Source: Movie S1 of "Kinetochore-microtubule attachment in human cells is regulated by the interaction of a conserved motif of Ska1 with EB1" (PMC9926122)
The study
The authors ask how the Ska complex, which helps attach kinetochores to spindle microtubule ends in human cells, is recruited there, and what part the microtubule plus-end protein EB1 plays. Besides cell experiments, they image purified proteins by high-speed atomic force microscopy (HS-AFM).

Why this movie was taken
It belongs to a set of three (EB1, Ska1, and the two mixed) and, by its number and file order, is recombinant EB1 alone, 10 nM. The supplement cites Figure 3a, apparently Figure 4A of the published paper. There are no cells and no fluorescence: protein in buffer was placed on mica and scanned in tapping mode. Colour reports height, brighter meaning taller; the figure's colour scale is set at 4.25 nm. Single panel, stated as 50 × 50 nm, 80 × 80 pixels, 0.15 s per frame. The printed clock runs from 0.00 to 14.10 s; many file frames are repeats. No scale bar is visible in the frames supplied.

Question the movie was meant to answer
What shape does EB1 alone have on the surface, and does the arrangement of its parts change over time?

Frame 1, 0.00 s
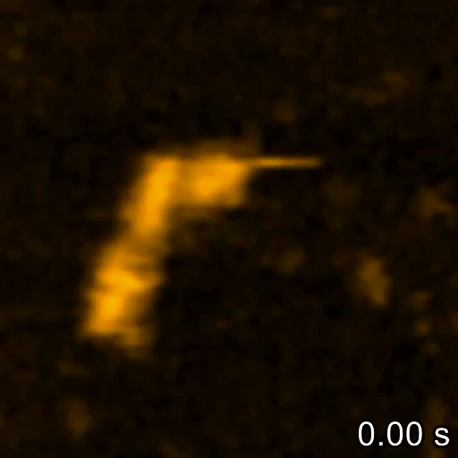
EB1 is a homodimer that recognises growing microtubule ends. From structural work, each chain has an N-terminal calponin-homology (CH) domain that binds between tubulin subunits, then a flexible linker, then a coiled coil that pairs the chains and ends in the EB-homology domain and acidic tail, where many partners dock. The linkers should let the two CH domains move relative to the paired C-terminal part. With no microtubule or Ska1 present, this movie probes that intrinsic flexibility, giving a baseline for the mixture, although mica may restrain the protein or flatten it.

At the start, the protein lies extended and sharply bent, with three raised parts joined in a chain: a compact block, a rod-like middle and a broader far end. Using the stated field, the arms are roughly 10 and 20 nm long, with widths inflated by the tip. One dimer with extended linkers could span this, and the end masses may be CH domains flanking the paired C-terminal region, but height alone cannot identify domains or exclude two dimers. The far end has ragged edges from one scan line to the next, suggesting it moves during the 0.15 s scan. The thin spike beside the block is about one scan line thick, so it is probably a momentary displacement or tip effect rather than a stable strand.

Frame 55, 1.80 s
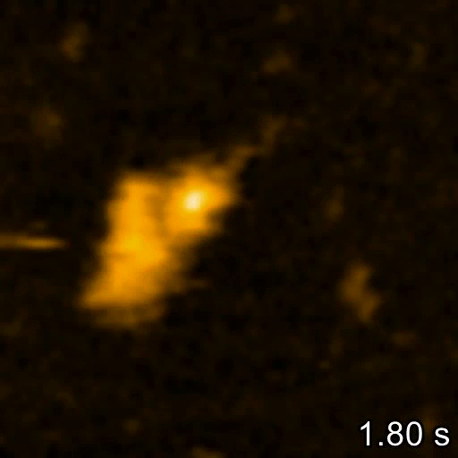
EB1 has gone from extended to compact. The far end draws in toward the block, cutting the distance between their centres from about 17 to 10 nm. Most of this happens between roughly 0.3 and 0.9 s, and the folded form then holds. Measured against a low surface feature that drifts slightly, the far end moves most, about 5 nm, while the block shifts only 1-2 nm, so the block is probably the better anchored part. The block does not stay fixed in direction, however: it turns upright over the same interval, so that the rod and block now lie side by side. A shallow groove still separates them, so they have not merged.

With no partner or energy source, this is probably thermal motion at flexible joints, such as the linkers, as contacts with mica break and re-form; a push from the tip could contribute. The tallest spot, on the far end at 0.30 s and later on the block, comes and goes, suggesting brief lifting or repacking. A low strand beside the block could be a disordered segment. The original spike is gone, and a similar streak now lies away from the protein, supporting a transient origin.

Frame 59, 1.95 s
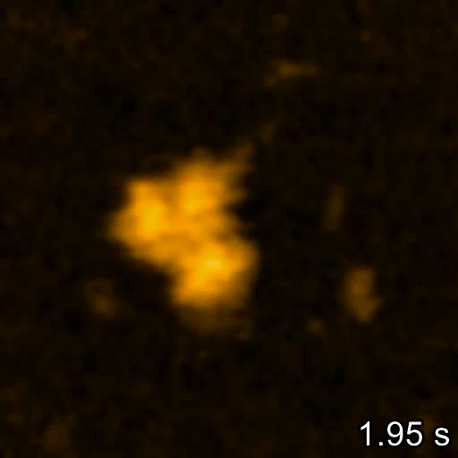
EB1 folds tighter within one 0.15 s frame, showing that the compact form was only a brief pause. The far end swings roughly 8 nm sideways, across the foot of the rod to the block's side of the body, shortening the distance between its centre and the block's from about 10 to 7-8 nm. The block and the upper rod move only 1-2 nm and the low surface feature stays in place, so this is internal motion rather than drift. The swing is faster than the scan can follow, so its path is unresolved.

Three lobes of similar height now form a triangle joined by lower material. That fits two CH domains and a paired C-terminal region on flexible linkers, though it cannot say which lobe is which or exclude two dimers. Because the elongated part bends at mid-length, it is probably two parts lying end to end rather than one stiff coiled coil. Thermal motion after a mica contact breaks probably drives the swing, but the tip could have helped. The block has lost its tall spot, consistent with brief lifting.

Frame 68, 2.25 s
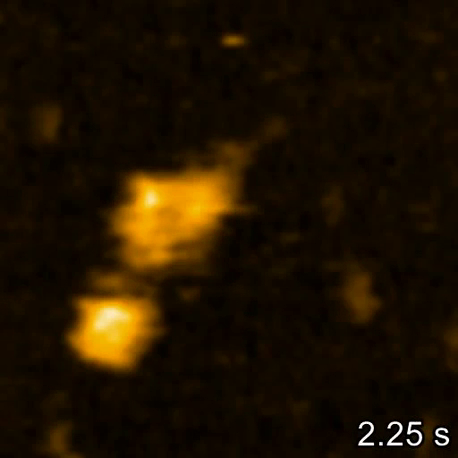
EB1 opens again, so the tight triangle lasted only a frame or two. The mobile lobe swings back past the foot of the rod toward the side it started from, in two steps of about 5 and 8 nm, and goes farther out than before: its centre is now about 13 nm from the rod and 16-18 nm from the block. The block and rod stay together and, like the low surface feature, hardly move.

At 2.10 s, streaks and an abrupt scan-line edge where the lobe begins suggest it was moving during the scan. By 2.25 s only thin, low material spans the gap, as expected for a flexible linker between folded domains. The lobe could be a CH domain, but a departing second molecule is not excluded. It also stands taller, perhaps through turning or lifting off mica. Thermal motion probably drives this, with possible help from the tip.

The faint bridge leads from the lobe to the rod, so the original block-rod-lobe order is kept. The lobe can therefore swing to either side of the rod's end without changing its connection, which supports a flexible joint there.

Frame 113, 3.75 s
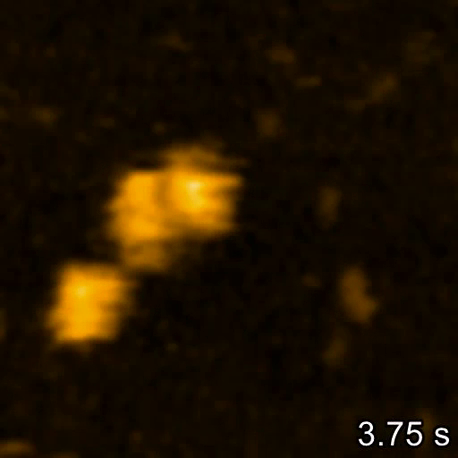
EB1 stays open, but its outlying lobe never settles and at one moment nearly escapes. For most of this 1.5 s the lobe wanders within roughly 3-4 nm, about 12-14 nm from the rod, changing position and outline while the block and rod remain paired. At 2.85 s it leaps about 6 nm farther out, to more than 20 nm from the rod, leaving some 9 nm of nearly bare mica between their edges; one frame later it is back beside the rod. Because the low surface feature holds still, this is the lobe's own motion. It ends about 11 nm from the rod, its edge almost touching.

Reaching so far and returning within one frame is what a long flexible tether would give. The EB1 linker is about 70 residues long (PMC3765442), enough by contour length to span that gap, and a low, narrow fragment lies in the gap at 2.85 s, possibly part of it. Low material otherwise comes and goes: it joins lobe and rod at 2.40 s, is missing at 2.70 s, and is strongest at 3.45 s. A thin disordered chain could easily escape detection in some scans. The return weakens the departing-molecule idea, although a second molecule held by mica remains possible. The lobe's tall spot also flickers, gone at 2.70 s and back by 3.15 s. Sideways streaks and sheared outlines suggest loose attachment to mica, with thermal motion and tip contact both plausible contributors.

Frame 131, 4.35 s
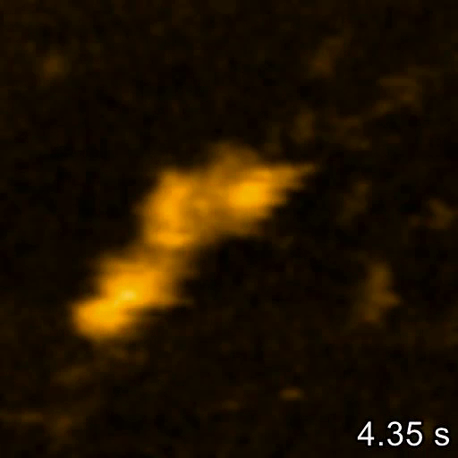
EB1 now loosens at its other joint, so the paired rod and block are not a rigid unit. Their shallow groove blurs at 3.90 s and returns at 4.05 s. Between 4.20 and 4.35 s the block's tall part then moves away from the rod, stretching their separation from about 5 to 8 nm and leaving lower material between them. The low surface feature and the whole protein shift about 2-3 nm the same way in that step, so only the extra block movement is internal.

The outlying lobe stays about 10-11 nm from the rod. Low material links the two more continuously from 3.90 s, and the lobe ends up elongated toward the rod, which favours a tethered lobe over a separate molecule. EB1 is again an open chain of lobe, rod and block, with the narrow rod in the middle. Two CH domains flexibly linked to a paired C-terminal region could look like this, but height cannot assign them. The block is also lower, perhaps from turning or settling; thermal motion is the likely driver, though tip contact could help.

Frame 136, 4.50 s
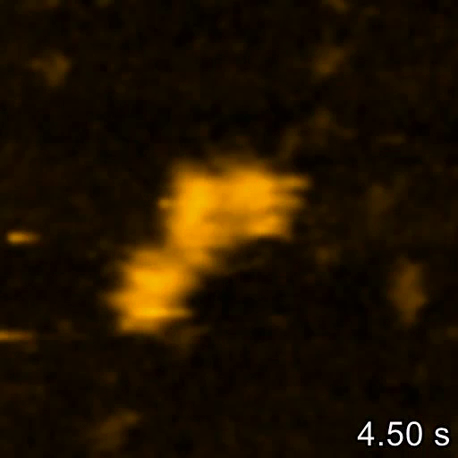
EB1 partly closes its block-rod joint again, so the loosening at 4.35 s was reversible. The block's main mass returns from about 8 to 6-7 nm from the rod within one frame, and raised material largely fills the space between them, leaving only a shallow dip. The rod and nearby low features shift about 2-2.5 nm together, apparently from drift, while the block barely moves in the image. The same scan lines cross block and rod, so drift cannot explain the change in their separation.

The outlying lobe mostly follows the drift and stays about 9 nm from the rod, still joined by a low neck, further supporting a tether. Its tall spot and outward extension disappear, leaving a more compact outline, perhaps through turning or retraction. The block's ragged edge suggests motion during the scan. EB1 is probably sampling open and closed arrangements thermally as flexible joints move and weak mica contacts change, although tip contact could contribute.

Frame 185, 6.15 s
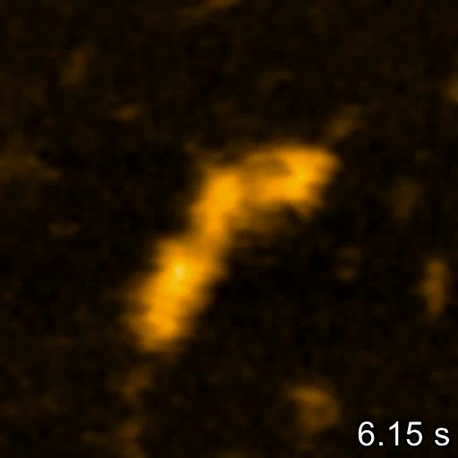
EB1 now stays open at both joints, as a bent three-part chain. The block-rod separation widens again after 4.50 s, fluctuates to 4.95 s, and then holds at roughly 7-9 nm. The 4.50 s closure, rather than the 4.35 s opening, therefore now looks like the brief excursion. The whole protein drifts with the low surface feature by about 3-4 nm, but the block moves farther than the rod, so the opening is internal.

The outlying lobe stays about 9-11 nm from the rod, alternating between a kinked junction and near alignment, as at 5.55 and 6.15 s. The neck thins almost to nothing at 5.10 s and refills, but the lobe does not leave, further supporting a tether. Its tall spot returns, strongest at 5.85 s, probably through turning or lifting.

The narrow rod between two mobile masses could be the paired C-terminal region flanked by CH domains. However, both linkers leave the same end of the coiled coil, so one would have to run alongside it; the assignment stays tentative. At 6.15 s two low strands enclose a gap between rod and block, possibly linker segments. Thermal motion probably drives these changes, with tip contact possible.

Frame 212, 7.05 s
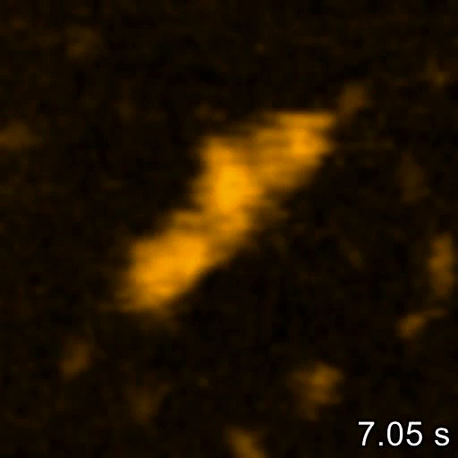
EB1 keeps its three-part chain but straightens it, so the open form is a lasting yet flexible arrangement. The outlying lobe stays about 10 nm from the rod and the block about 7-8 nm, while the bend at the rod relaxes from roughly 40° to 20°, mostly after 6.75 s. Much of the protein's shift matches the 2-2.5 nm drift of the low surface feature; the block's extra movement is only 1-2 nm, enough to bring it nearer the line of the other two parts.

The gap between rod and block fills at 6.45 s and partly reopens by 6.60 s, with a small enclosed dip at 6.75 s; by 7.05 s the enclosed dip is gone but a plain groove separates the two. Its recurrence suggests a real, mobile structure, but one bordering strand is nearly as tall as the block, so my earlier reading of both as linkers is doubtful; that one may be folded protein.

By 7.05 s the block is lower and streaked and the lobe has lost its tall spot, while the rod is broader. Thermal turning or looser mica contact could explain this, with tip contact also possible.

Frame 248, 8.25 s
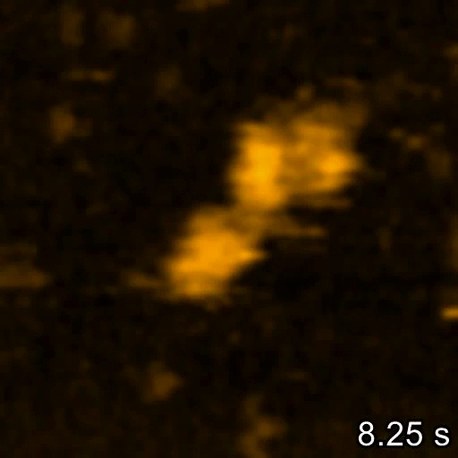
EB1 straightens almost fully, then bends again at the block-rod joint, so neither shape is a fixed state. Near 7.20 s its three parts lie almost in line. Between 7.65 and 7.80 s the block and rod shift about 1 nm in opposite directions and the block spreads out beside the rod, increasing the chain's bend from roughly 25° to 40°, where it stays. The low surface feature moves only about 0.4 nm in that step, so the bend is internal; the later shift of about 4 nm is mostly drift shared with that feature.

The block also draws in, from about 9 nm from the rod at 7.20 s to 6-7 nm, and changes from a narrow, inclined strip to a broader, uneven mass beside it, probably by turning or rearranging at a flexible joint. The lobe stays about 9-11 nm from the rod through a thin neck, further supporting a tether, while its tall spots come and go. The rod now looks about 9 nm long and narrow, compatible with a paired coiled coil but not proof. Low streaks beside the block and neck suggest loose segments or tip-disturbed contacts; thermal motion remains the likely driver.

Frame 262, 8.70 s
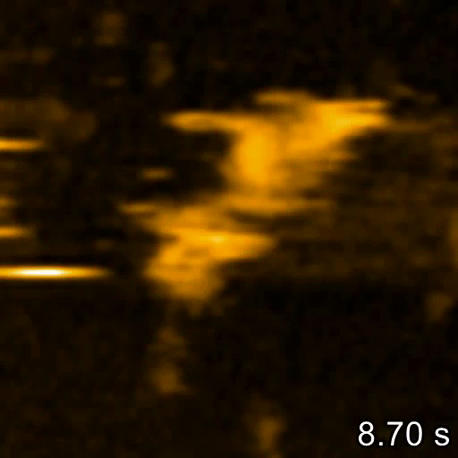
EB1 holds its bent three-part form to 8.55 s, then is disturbed in the 8.70 s scan without coming apart. Until then, the lobe stays about 10-11 nm and the block about 6 nm from the rod. Raised material fills much of the lobe-rod neck by 8.55 s, perhaps as a linker segment settles or the rod turns toward the lobe.

At 8.70 s a thin arm juts sideways from the rod, the block is drawn out and the lobe is ragged. Similar streaks, one taller than EB1, cross bare mica in the same band of scan lines, so the arm is probably a tip disturbance or loose material dragged past rather than an unfolded domain. A second molecule passing by is also possible.

The rod and the low surface features move less than about 1.5 nm, so the rod's anchoring survives. The apparent widening at both joints is too distorted to count as a new conformation.

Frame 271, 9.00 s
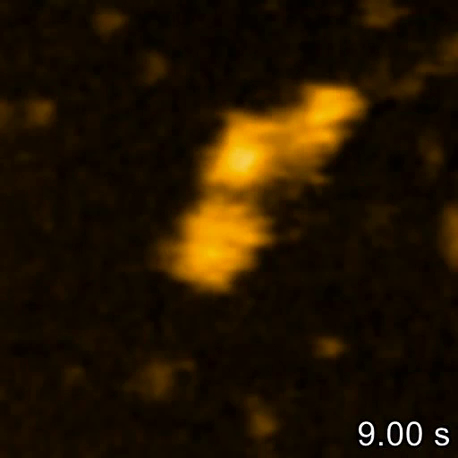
EB1 comes through the disturbance with its bent three-part chain intact. The thin arm beside the rod is gone within 0.15 s while both neighbouring parts remain, so it was not a stably unfolded domain; a tip disturbance or passing material remains likely.

The outlying lobe recovers later. At 8.85 s its outline is cut and offset by about 4 nm at one scan line, as if it jumped during the scan, although streaks in the same lines mean the tip may have moved it. By 9.00 s it is compact again, about 10 nm from the rod across a low neck, consistent with a tether.

At the other joint, the block goes from a compact mass about 7 nm from the rod, behind a groove, to an elongated one centred nearly 9 nm away and reaching farther, linked by lower material. The rod becomes the tallest part, perhaps by turning or lifting. Low surface features shift only about 1 nm, so the block's stretching is mostly internal, probably thermal motion at a flexible joint. The overall bend comes back to about 45-50°.

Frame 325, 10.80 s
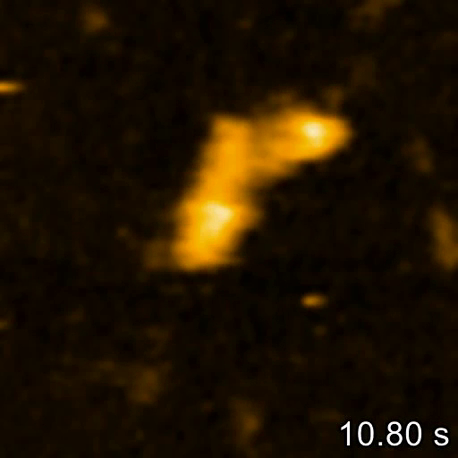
EB1 draws in at both ends without folding up, then swings its block to sharpen the corner at the block-rod joint. The outlying lobe moves from about 10 nm from the rod to 8 nm, with a jump of about 3 nm between 9.45 and 9.60 s, and to 7 nm by 9.90 s. Its lower edge is streaked at 9.60 s, as if it were still moving. By 9.90 s the neck has filled to almost the height of its neighbours and stays filled, perhaps because the lobe turned and packed against the rod. A tall spot appears on the lobe at 9.90 s, is gone at 10.05 s and returns from 10.20 s. The close contact persists, so this joint can hold a semi-stable arrangement as well as flex.

The block first retracts to about 6-7 nm from the rod, lying beside it across a groove. Between 10.65 and 10.80 s it turns by about 30° within one frame, its free tip swinging about 4 nm, and it becomes taller. The rod and low surface features barely move in that step, so the swing is internal. One joint moves while the other holds, suggesting at least partly independent hinges. Thermal motion probably drives both, with tip contact still possible.

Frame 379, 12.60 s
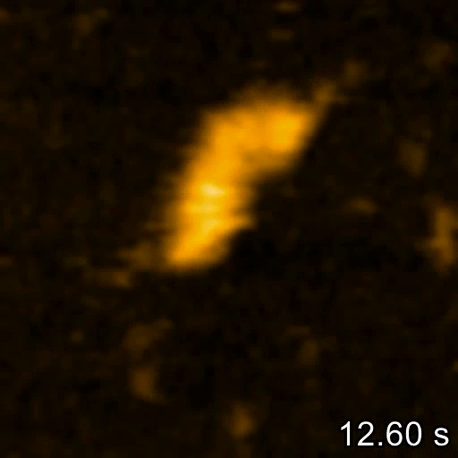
EB1 tucks its block in against the rod and closes the groove between them, so both joints are packed into one nearly continuous, curved body. The closure comes early: the block swings back from its 10.80 s position, the groove shallows by 11.10 s, and by 11.25 s the two parts already merge into an arch. The bend at the rod then eases, and at 11.70 s the body is at its straightest. A compact arch returns at 11.85 s and holds. The block's main mass ends about 6 nm from the rod instead of 7-8, while low surface features barely move, so the change is internal.

The lobe stretches outward by 1-2 nm at 11.10 s and retracts by 11.40 s, but stays packed against the rod throughout. Its tall spot vanishes at 11.10 s and is back at 11.55 s, so it comes and goes while the packing holds. The domains probably pack through weak, reversible contacts, with thermal motion at the linkers and possible tip contact.

Low strands trail from both ends from about 11.85-12.00 s. They could be disordered segments, but faint material already lay nearby, so loose surface material is possible.

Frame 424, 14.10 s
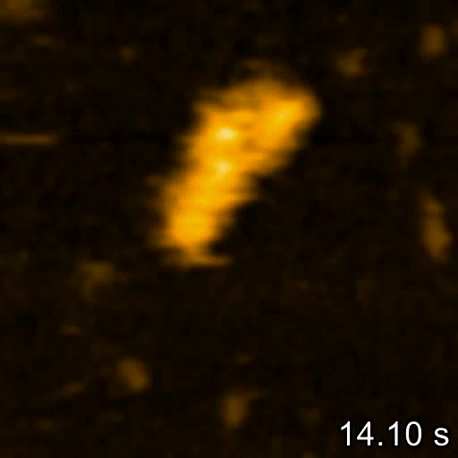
EB1 partly reopens its block-rod joint without extending: it holds its curved arch to 13.05 s, then a shallow groove appears between block and rod at 13.20-13.35 s, fills again at 13.50 s, and returns from 13.65 s. The two parts do not move apart; their centres stay only about 5-6 nm apart, and by 14.10 s the elongated block lies alongside the rod, joined to it by uneven material around a small dip. Low surface features shift only about 1 nm, so this repacking is mostly internal. The closed joint was therefore another weak contact that opens and closes reversibly, probably by thermal motion, possibly with tip help.

The lobe stays packed against the rod throughout, drawing about 1 nm closer at 13.80-13.95 s. The tallest spot shifts between lobe, neck and rod, and at 13.95 s it is the tallest of the whole movie for a single frame, so it reports local lifting or turning and cannot mark one domain. The trailing strands disappear, leaving separate low patches nearby, which favours loose surface material over disordered tails.

Over 14 s, EB1 alone repeatedly changes how its three connected parts are arranged. This fits a dimer with flexible linkers, although domain identities, and whether this is a single dimer, remain unproven.

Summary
EB1 is a homodimer. From structural work, flexible linkers join two microtubule-binding CH domains to a paired C-terminal region where partners dock. Here it behaves as three connected masses, a block, a narrow rod and a lobe, always in that order, with two mobile joints. It starts bent and extended (0.00 s), draws in by about 0.9 s, folds into a tight triangle (1.95 s) and reopens by 2.25 s. The lobe then wanders within 3-4 nm, except at 2.85 s, when it leaps to more than 20 nm from the rod and is back one frame later. From about 4.65 s EB1 is mostly a bent chain, nearly straight around 7.20 s and bent again by 7.80 s. It survives a disturbed scan at 8.70 s. The lobe packs against the rod by 9.90 s and stays there; the block packs in from about 11.25 s, giving an arch, and a shallow groove reappears from 13.20 s. Thermal motion probably drives this, modified by mica and the tip.

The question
The movie answers this partly. EB1 alone has no single fixed shape: it is most often a bent chain with a narrower middle and two end masses, extended at 0.00, 6.15 and 9.00 s and more compact after 9.90 s. Its arrangement clearly changes within one or a few 0.15 s scans, through folding (1.95 s), excursion of a lobe (2.25-3.75 s), straightening (7.20 s) and compaction (9.60-11.25 s). Low surface features move much less in the key steps, so drift does not explain these changes. The protein's summed height signal varies by only about 7% outside disturbed or clipped scans, so no part was visibly gained or lost. Unresolved are which mass is which domain, and how much tip and mica contribute. GFP-tagged EB1 stays dimeric down to 0.5 nM in solution (PMC3765442), which makes a dimer likely at 10 nM, but larger EB1 oligomers have been seen by size exclusion (PMC4894954), so a single dimer is not proven. This is one molecule, without Ska1 or a microtubule in the same field for comparison.

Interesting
1. The chain always bends toward the same side, most often by roughly 30-50°, and never measurably the other way. The linkers may favour this geometry, or mica may hold the protein by one face; low to moderate confidence. Test by measuring angles in many molecules on different surfaces, and by single-molecule FRET in solution.

2. The two joints sometimes move separately: between 10.65 and 10.80 s the block turns by about 30° while the lobe stays packed. At 2.85 s the lobe leaps and returns while block and rod hold still; the roughly 70-residue linker (PMC3765442) is long enough to allow this. The CH domains may search for binding sites independently; moderate confidence for the motion, low for the function. Test by correlating joint movements across molecules at several tip forces, and in linker-shortened mutants.

3. Compact arrangements last very different times: a frame or two for the triangle (1.95 s), about a second for the first folded form (0.90-1.80 s), and over 4 s for the lobe packed on the rod (9.90 s to the end). Weak contacts may hold the parts together. In other work the EB1 C-terminus binds the CH domain and inhibits microtubule binding (PMC6023887), so this could be a glimpse of that self-inhibited form, but nothing here identifies the domains; low confidence. Test with tail deletion, changed salt, cross-linking mass spectrometry and a domain-specific tag.

